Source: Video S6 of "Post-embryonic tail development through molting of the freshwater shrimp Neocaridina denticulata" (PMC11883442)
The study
The authors follow the tail of newly hatched shrimp towards the first molt, using fixed-tissue microscopy and live imaging. The tail consists of a central telson, with 16 setae, and the uropods, present as primordia in the newly hatched animal.

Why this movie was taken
To follow the tail continuously in one living animal. If this is Video S6, Alexa Fluor 647-conjugated WGA, a lectin, was injected into the abdomen of a larva about 10 h after hatching; no genetic label was used. The larva was held in a glass-bottom dish by UV-LED resin on either side of the rear abdomen. The single greyscale panel shows WGA signal, which according to the authors marks vessels, neurons, hemocytes and tissue contours, but not every cell. Confocal z-stacks (2 µm steps) were taken every 20 min; the clock runs from 00:00:00 to 49:20:00 (h:min:s). Scale bar 50 µm.

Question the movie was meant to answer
How do the labelled cells and the outline of the tail tissue behave over time during this first stage?

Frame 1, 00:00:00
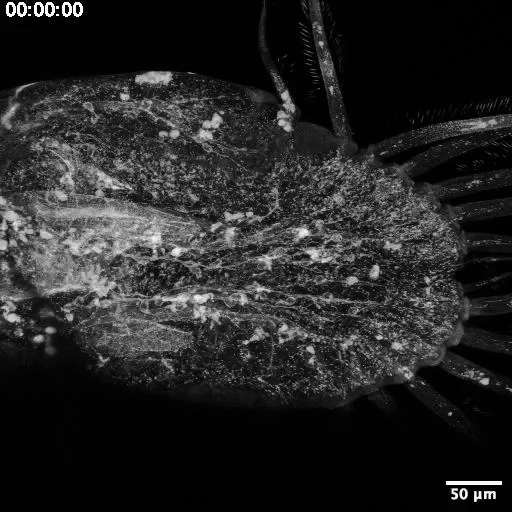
The larval tail is a flat, blood-filled paddle, with a single-layered epidermis lining a rigid cuticle that cannot stretch. To grow, crustacean epidermis generally detaches from the old cuticle (apolysis), folds and reshapes beneath it, secretes a new cuticle and then sheds the old one. Here that cycle should also shape new setae and the uropods, which start as primordia inside the newly hatched tail. The movie asks how the tissue outline and the WGA-labelled cells behave during this preparation. WGA binds sialic acid and N-acetylglucosamine sugars, so it reports glycan-rich surfaces and uptake rather than one cell type.

At the start, the telson tissue still fills its cuticle almost to the scalloped margin where the setae insert, with only a thin dim rim outside it, which suggests that wide retraction has not begun. Thin processes run lengthwise and fan out toward the setal bases, probably sensory axons and perhaps narrow hemolymph channels. Bright rounded cells about 10 µm across, probably hemocytes, lie singly or in clusters along these tracts, and labelled material also sits inside several setal shafts. Denser elongated tissue toward the abdomen is probably muscle and hindgut. The uropod primordia cannot be securely outlined yet, and one frame cannot tell circulating hemocytes from settled ones.

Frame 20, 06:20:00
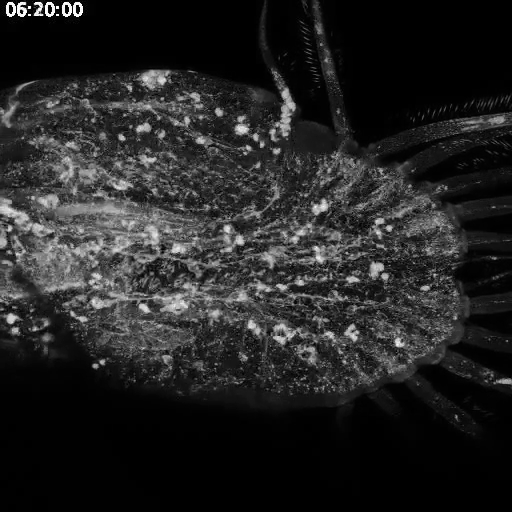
Hemocytes are moving through a tail whose framework stays in place. Along the flank, rounded cells gather into a larger group during the first hours, then scatter from about 04:40, and by 06:20 more of them sit at the base of the nearby lateral seta. Elsewhere in the telson, clusters also rearrange between the long tracts. The slow regrouping over hours suggests crawling or repeated attachment and release, perhaps alongside drift in the hemolymph; 20-min sampling cannot separate these. Any role in clearing lectin or in molt preparation is a guess.

The setal contents are starting to move too. Labelled material in a lateral seta and in some distal setae creeps toward the setal bases at a few micrometres per hour while the shafts stay still. This may be living tissue beginning to withdraw from the old setae, an early sign of apolysis, although loose cells or fragments carried in the lumen could look the same.

The long processes and the curved branch beside them keep their positions, supporting neurons or other anchored tissue, and the tissue edge behind the scalloped margin has barely moved. The fine WGA texture behind it forms clearer radial bands toward the setal bases, perhaps epidermis organising around future setae, although redistribution or uptake of lectin could look similar.

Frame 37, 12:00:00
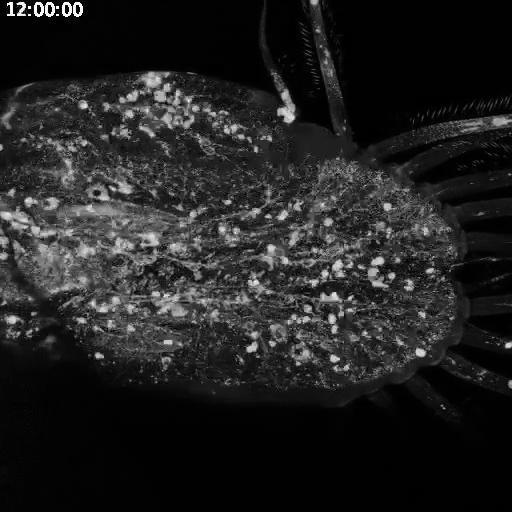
The tail epidermis begins to draw away from the old cuticle while hemocytes keep redistributing. By 12:00 the presumed epidermal edge lies about 3–6 µm farther inside the scalloped cuticle than at the start. Beside the lateral setae, where the telson meets the flank lobe, it has withdrawn about 10 µm, leaving a dim rim that now has no tissue texture. Labelled material also continues to slide down several setal shafts toward the telson. Together these fit early apolysis with tissue compaction.

Along the flank, the cells scattered at 06:20 regroup into a dense patch near the margin by 12:00, and the string of cells that ran from the lateral seta into the body has mostly cleared, leaving a compact clump at the setal base. In the distal telson, bright rounded cells roughly double from about 08:20. They may be arriving from the abdomen, or resident cells may be taking up enough WGA to become visible; I see no divisions. Some hold their place for hours while others shift, fitting intermittent adhesion.

The main tracts stay put and remain good nerve candidates, while the tip of the curved branch has begun to shift inward by about 5 µm. The radial bands behind the setae look more speckled, although compression exaggerates this at 12:00.

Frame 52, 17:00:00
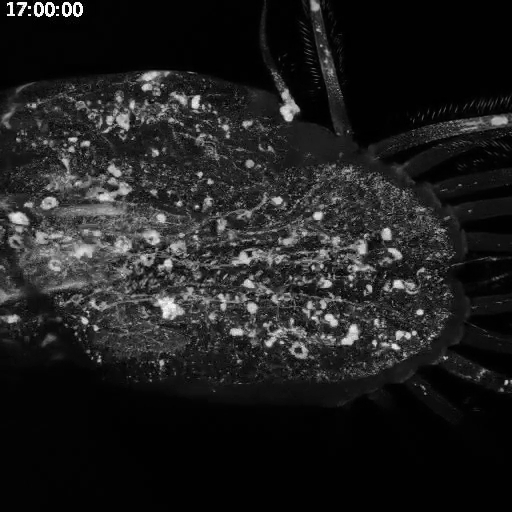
The tissue keeps retreating from the old cuticle, now at roughly 1 µm per hour. By 17:00 the presumed epidermal edge lies about 5–14 µm inside its starting position, depending on place, while the scalloped rim and setae stay where they were. Texture inside the edge moves inward with it, so the widening rim reflects real displacement rather than fading WGA. The curved branch is carried inward too. In the newly opened gap beside the lateral setae, a fine forked thread becomes visible, fixed to the cuticle at its outer end. It may be a sensory process or its sheath.

Hemocytes use the setal lumens while these are still open: bright rounded cells lie inside distal shafts from about 12:20, several pass down to the setal bases and into the telson by 14:20, and another group lies in one shaft until about 16:40, then is mostly gone. They may be moving out with the retreating tissue. Elsewhere the dense flank patch loosens, while a bright elongated patch at the margin and the setal-base clump persist. In the distal telson, cells become crowded on the side away from the flank patch from 14:40 to 16:00. A large irregular clump beside a long tract becomes prominent only in the last hour, perhaps through aggregation; lectin itself can cross-link cells.

One ring-shaped body near the telson margin stays put, suggesting a settled cell with an unlabelled centre rather than a circulating hemocyte.

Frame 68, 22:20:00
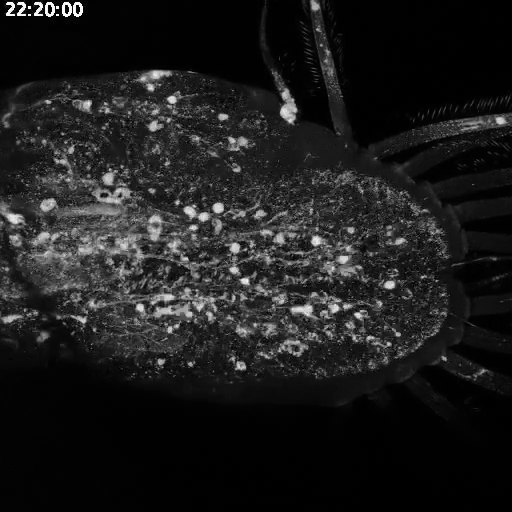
The epidermis continues to pull inward, so apolysis with tissue compaction is now well supported. By 22:20 its edge lies about 8–18 µm inside its starting position and the dim rim is wider all round. A waist deepens between the telson and the flank lobe. The lobe is probably a uropod primordium, since a fixed tail in the same study shows such lobes beside the telson base. The telson is therefore narrowing toward a paddle inside a cuticle that keeps its old shape. The forked thread beside the lateral setae becomes longer as tissue withdraws from its cuticle-bound end, and a few small bodies still slide down the setal shafts.

Hemocyte groupings turn over meanwhile. The large clump beside the long tract persists to about 18:40, then breaks down into smaller patches. This argues against irreversible lectin cross-linking and fits reversible adhesion, although death or loss of label could contribute. Cells crowd the distal side away from the flank patch until about 21:20, then thin out, while a group gathers near the curved branch from about 20:00 and a few cells remain there at 22:20. Flank cells become sparser, but the marginal patch and setal-base clump remain, as does the ring-shaped body near the telson margin. The long tracts hold their course, while the curved branch moves with the retreating tissue.

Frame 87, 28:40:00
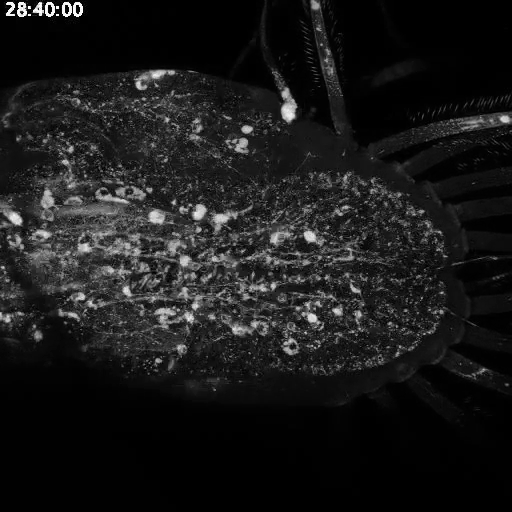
The epidermis keeps withdrawing, though more slowly. By 28:40 its edge lies about 9–18 µm inside its starting position, and the waist between telson and probable uropod primordium has drawn in by about 30 µm. The outer tip of the curved branch has moved inward with it, so this process is tied to the moving tissue rather than to the cuticle. The forked thread now spans more of the gap, and the last small body sliding in one distal seta crosses the empty rim by about 25:00, consistent with a shaft and rim cleared of tissue.

Hemocytes continue to exchange between sites, but the distal telson is losing bright cells. Cells gather near its margin, on the side away from the flank patch, at 23:20 to 24:20, then disperse; a bright pair lies between the central tracts at 26:40, and by 28:40 only scattered cells remain distally. Others come and go beside the curved branch. Such turnover again fits reversible attachment, though loss of label could contribute. The flank is sparser too, exposing fine, probably neural, processes.

The ring-shaped body persists, and a pair of dark-centred bodies beside the probable hindgut also stays put; they may be settled cells whose nuclei exclude lectin. The fine WGA haze has gradually become coarser puncta, perhaps because cells are internalising lectin, although clustering on the surface could look the same.

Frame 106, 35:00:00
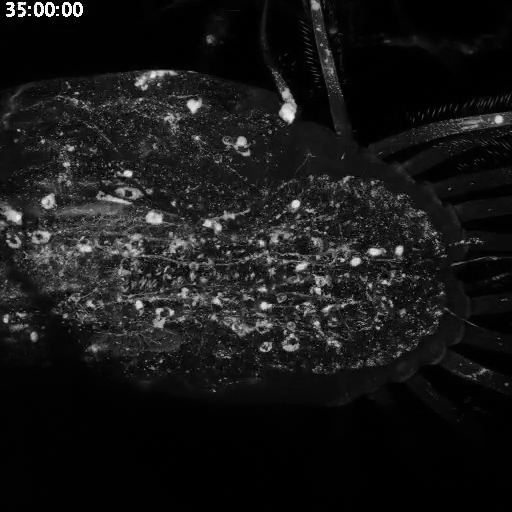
Hemocytes partly return to the distal telson, but the recovery is small. Bright rounded cells increase a little from about 29:20 to 33:00 and occupy different sites from hour to hour, yet by 35:00 they are again far fewer than at 12:00–17:00. The remaining ones include several spaced along a central tract toward the tip, perhaps following a hemolymph channel or crawling along it. At 32:00 some labelled bodies between the tracts look irregular and branched while others are round, which would fit cells spreading to attach and rounding up to move, although overlapping cells could look the same.

Some sites hold cells much longer: one beside the hindgut and the small flank group stay occupied throughout. The ring-shaped body persists, but only one of the dark-centred pair near the hindgut is now clear, so the other may have moved, changed or lost label.

The epidermal retreat is approaching its end. The edge moves only another few micrometres, to about 10–23 µm inside its starting position, which leaves a gap of roughly 20–30 µm to the old cuticle. Threads still cross this gap from tissue to cuticle beside the lateral setae and toward the tip. The long tracts keep their positions, and the curved branch has stopped shifting visibly. A slowing retreat fits a tissue that has reached a compact form, though WGA cannot show whether it is now secreting new cuticle.

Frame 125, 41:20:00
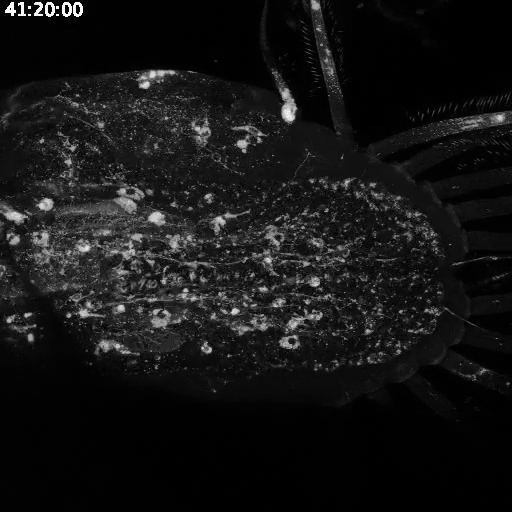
The telson's hemocytes appear to be shifting from rounded toward spread forms. The bright rounded cells spaced along the central tract at 35:00 move or disappear within an hour or two, and from about 39:20 few compact cells remain distally. Irregular, elongated bodies appear near the distal margin at 39:20 and 40:20, then are gone by 41:20. On the flank, rounded cells seen until 38:00 give way to looped and branched profiles beside one cell that stays round. This fits flattening and crawling, though replacement by other cells, or vacuolation under stress or lectin load, could look similar.

As neighbouring cells leave, the curved branch stands out between hindgut and distal telson as a short tapering process with a bright body at its base. The process is probably a neurite; the body could be a cell soma or a hemocyte resting on it. The ring-shaped body persists, and another dark-centred cell beside the central tract becomes clearer.

The epidermis has almost stopped retreating: its edge moves at most another micrometre or two over most of the margin and now lies about 11–24 µm inside its starting position, outlined by coarse puncta against the empty rim. The narrowed telson thus appears to have reached its compact shape while still inside the old cuticle. The threads bridging the gap persist.

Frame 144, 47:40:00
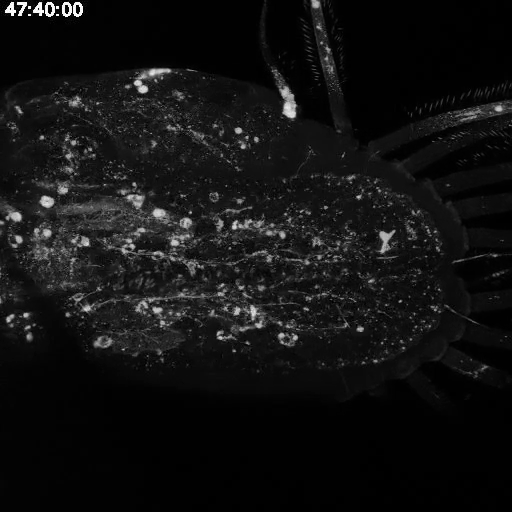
Hemocytes switch between spread and compact forms, so the spreading at 41:20 was not a one-way change. The flank's looped profile lasts to about 45:20, then gives way within 20 min to a clump and to small round bodies by 47:40. This fits rounding up, although cell exchange or fragmentation could look similar. In the distal telson, curved or elongated bodies appear from 43:20, and from about 46:20 to 47:40 a bright branched cell holds its place while changing outline, probably an attached hemocyte extending lobes.

Beside the curved branch between hindgut and telson, neighbouring bright bodies change shape and position while the thin process stays, so at least some are probably hemocytes resting on a neurite rather than its soma.

The epidermal edge holds its compact position, separated from the old cuticle by a wide empty rim crossed by threads. Its puncta thin out only slightly and gradually while setal label stays steady for most of the interval, which fits slow clearance of WGA, though depth shifts could contribute. The ring-shaped body persists.

From 47:20 the old setae near the lateral seta begin to swing away from the tail tip by several micrometres, although telson tissue and lateral seta hardly shift. After two days of near-stillness, this suggests strain on the old cuticle, perhaps from body movements or swelling before molting; swelling itself is not measured here.

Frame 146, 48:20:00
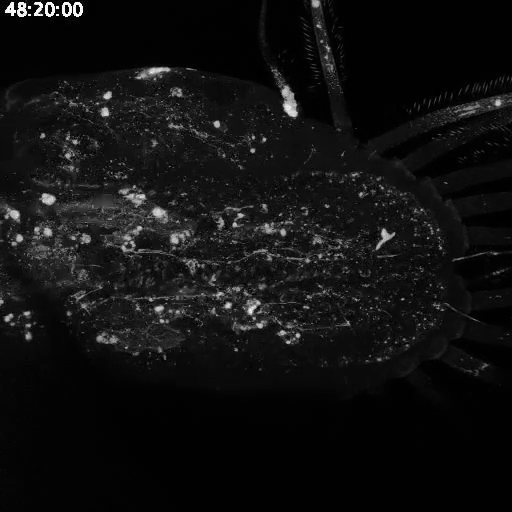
Hemocytes keep moving and changing shape on a 20-min scale. Beside the flank's marginal patch, two round cells appear to leave in turn: one is already farther inward at 48:00, and by 48:20 both probably sit well inside the tissue, though their identities are inferred. Such stepwise displacement fits crawling better than being swept away by hemolymph. The branched cell in the distal telson holds its place while its fork shortens and narrows, fitting an attached hemocyte remodelling its lobes.

Ring-shaped profiles also prove changeable. One appears beside the central tract at 48:00 where a string of bodies had been and is gone by 48:20, while two near the opposite margin become beaded clumps without leaving their sites. They may be spread hemocytes with WGA in vesicles around an unlabelled nucleus, or clusters seen together. A ring shape alone is therefore poor evidence for a particular cell type; the long stay of the marginal one still suggests a settled cell.

The nerve-like tracts and the retracted epidermal edge stay put inside the old cuticle. Outside them, the setae near the lateral seta swing farther, by about 4–5 µm since 47:40, while the tissue shifts by only about a micrometre. The old cuticle is therefore moving more than the tissue it encloses, which may be the first mechanical sign that it is about to be shed.

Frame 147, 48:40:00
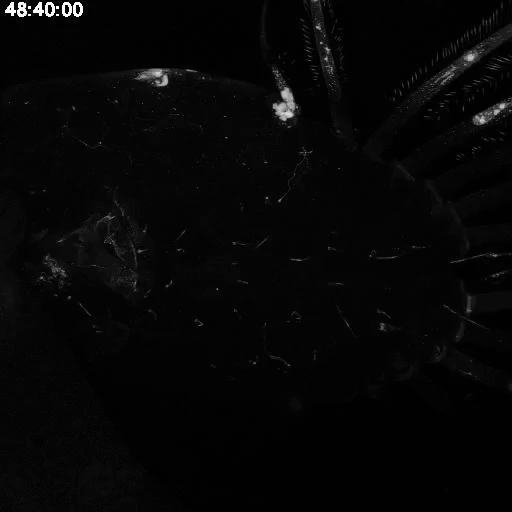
The larva has almost certainly molted: within one 20-min interval the living tail is gone, leaving its old cuticle, probably still held by the resin. Hemocytes, long tracts and punctate epidermis vanish together, while the scalloped margin and feathered setae remain, some having swung farther aside. Death or a focus shift would not easily empty the telson yet leave these sharp. The withdrawal itself fell between frames, and the gap that had opened between epidermis and cuticle over the preceding day means the two were already separated over most of the margin.

The short, thin lines left behind are probably cuticular linings of sensory hairs or gland ducts, pulled out with the exuvia. The forked thread beside the lateral setae stays attached to the cuticle and is now about 50 µm long, roughly twice the length seen crossing the gap at 47:40. Its inner part was therefore probably drawn out of the tissue, as a sensory sheath or duct lining would be. The folded sheet toward the abdomen may be shed hindgut lining or crumpled cuticle.

The long tracts left with the body, so they were living tissue and remain good nerve candidates. The marginal patch and setal-base clump remain, though reshaped, so they were probably attached to or trapped in old cuticle rather than resident hemocytes.

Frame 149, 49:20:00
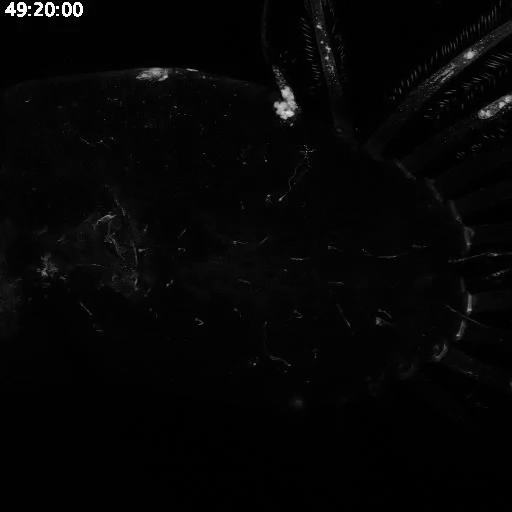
The shed cuticle stays empty, which strengthens the case that the larva molted out of it. Over 40 min no hemocytes, long tracts or epidermis reappear, and the short cuticular lines, probably linings of sensory hairs or ducts, keep their arrangement apart from slight tilting and fading. A living tail exchanged hemocytes on this timescale, whereas this cuticle only settles: the scalloped rim shows more clearly between the setal bases, probably because the thin sheet relaxes or shifts in depth.

Labelled bodies inside several setal shafts and the setal-base clump also stay put. They were therefore left behind by the retreating tissue, probably as trapped cells or debris. The patch on the flank margin loses its hooked profile and becomes more compact, which fits collapsing remains, although a stranded cell still rounding up could look similar.

The new telson and uropods are out of view, so this movie cannot show their final form.

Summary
The tail epidermis withdraws from a cuticle that cannot stretch, and the larva then leaves that cuticle behind. Labelled material starts creeping down some setal shafts in the first hours. From about 09:00–12:00 the tissue edge itself moves inward, at up to roughly 1 µm per hour, then slows and nearly stops by 35:00–38:00. By then it has moved about 10–24 µm, leaving a gap of roughly 20–30 µm, while the waist between telson and flank lobe has drawn in by about 30 µm. Across one level of the distal telson, tissue width falls from about 205 to 165 µm. Texture inside the edge moves with it, so fading WGA does not explain the change. This is probably apolysis with tissue compaction. The curved branch's tip is carried inward by about 30 µm; the long central tracts, probably nerves, largely persist.

Meanwhile hemocytes gather, disperse and change shape over hours. Bright cells in the distal telson roughly double by 11:00–17:00, when some also pass through setal shafts, then dwindle with only a small rebound near 29:20–33:00. Epidermal label becomes punctate and slowly sparser, perhaps through uptake and clearance. From 47:20 some old setae swing aside, and between 48:20 and 48:40 the living tail leaves; at 49:20 only cuticle and stranded material remain.

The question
The movie answers this partly. It answers tissue outline fairly well: the edge draws inward from a nearly unchanged cuticle between about 09:00 and 38:00, holds there to 48:20, and 48:40–49:20 show the emptied cuticle. Another WGA-labelled larva in the study also shows tissue drawing inward and then an emptied cuticle. When the epidermis first detached, and whether it was already making new cuticle, cannot be told from WGA.

For labelled cells, the frames clearly show repeated redistribution and shape change. Individual hemocytes cannot be followed reliably across 20-min gaps, and cell identities rest on shape. The flank lobe is probably a uropod primordium, by comparison with a fixed tail from the study, but its branching and the postmolt tail are not resolved.

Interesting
1. *Threads spanning the molt gap.* A forked thread near the lateral setae is fixed to the old cuticle and lengthens as tissue retreats. In the shed cuticle it is about 50 µm long, twice its visible length before the molt, as if pulled out of the tissue. It may be a dendritic sheath, a duct lining or an anchoring fibre; in premolt isopods, fibres run from tendon cells across the ecdysial space to the old cuticle [PMC3335404]. Persistence: fairly sure; identity: uncertain. Test with electron microscopy, neuronal tracing and touch responses before molting.

2. *Cells left on the old cuticle.* The setal-base clump and flank patch outlast the molt. They could be trapped hemocytes, debris or external microbes; I am unsure which. Test with nuclear and viability dyes, optical sections and sequencing of exuviae.

3. *Reversible hemocyte clustering.* Clumps form and dissolve, suggesting regulated adhesion, perhaps for surveillance or clearing lectin. Turnover: fairly sure; function: a guess. Test with faster imaging, a non-lectin hemocyte label and sugar-blocked WGA controls.

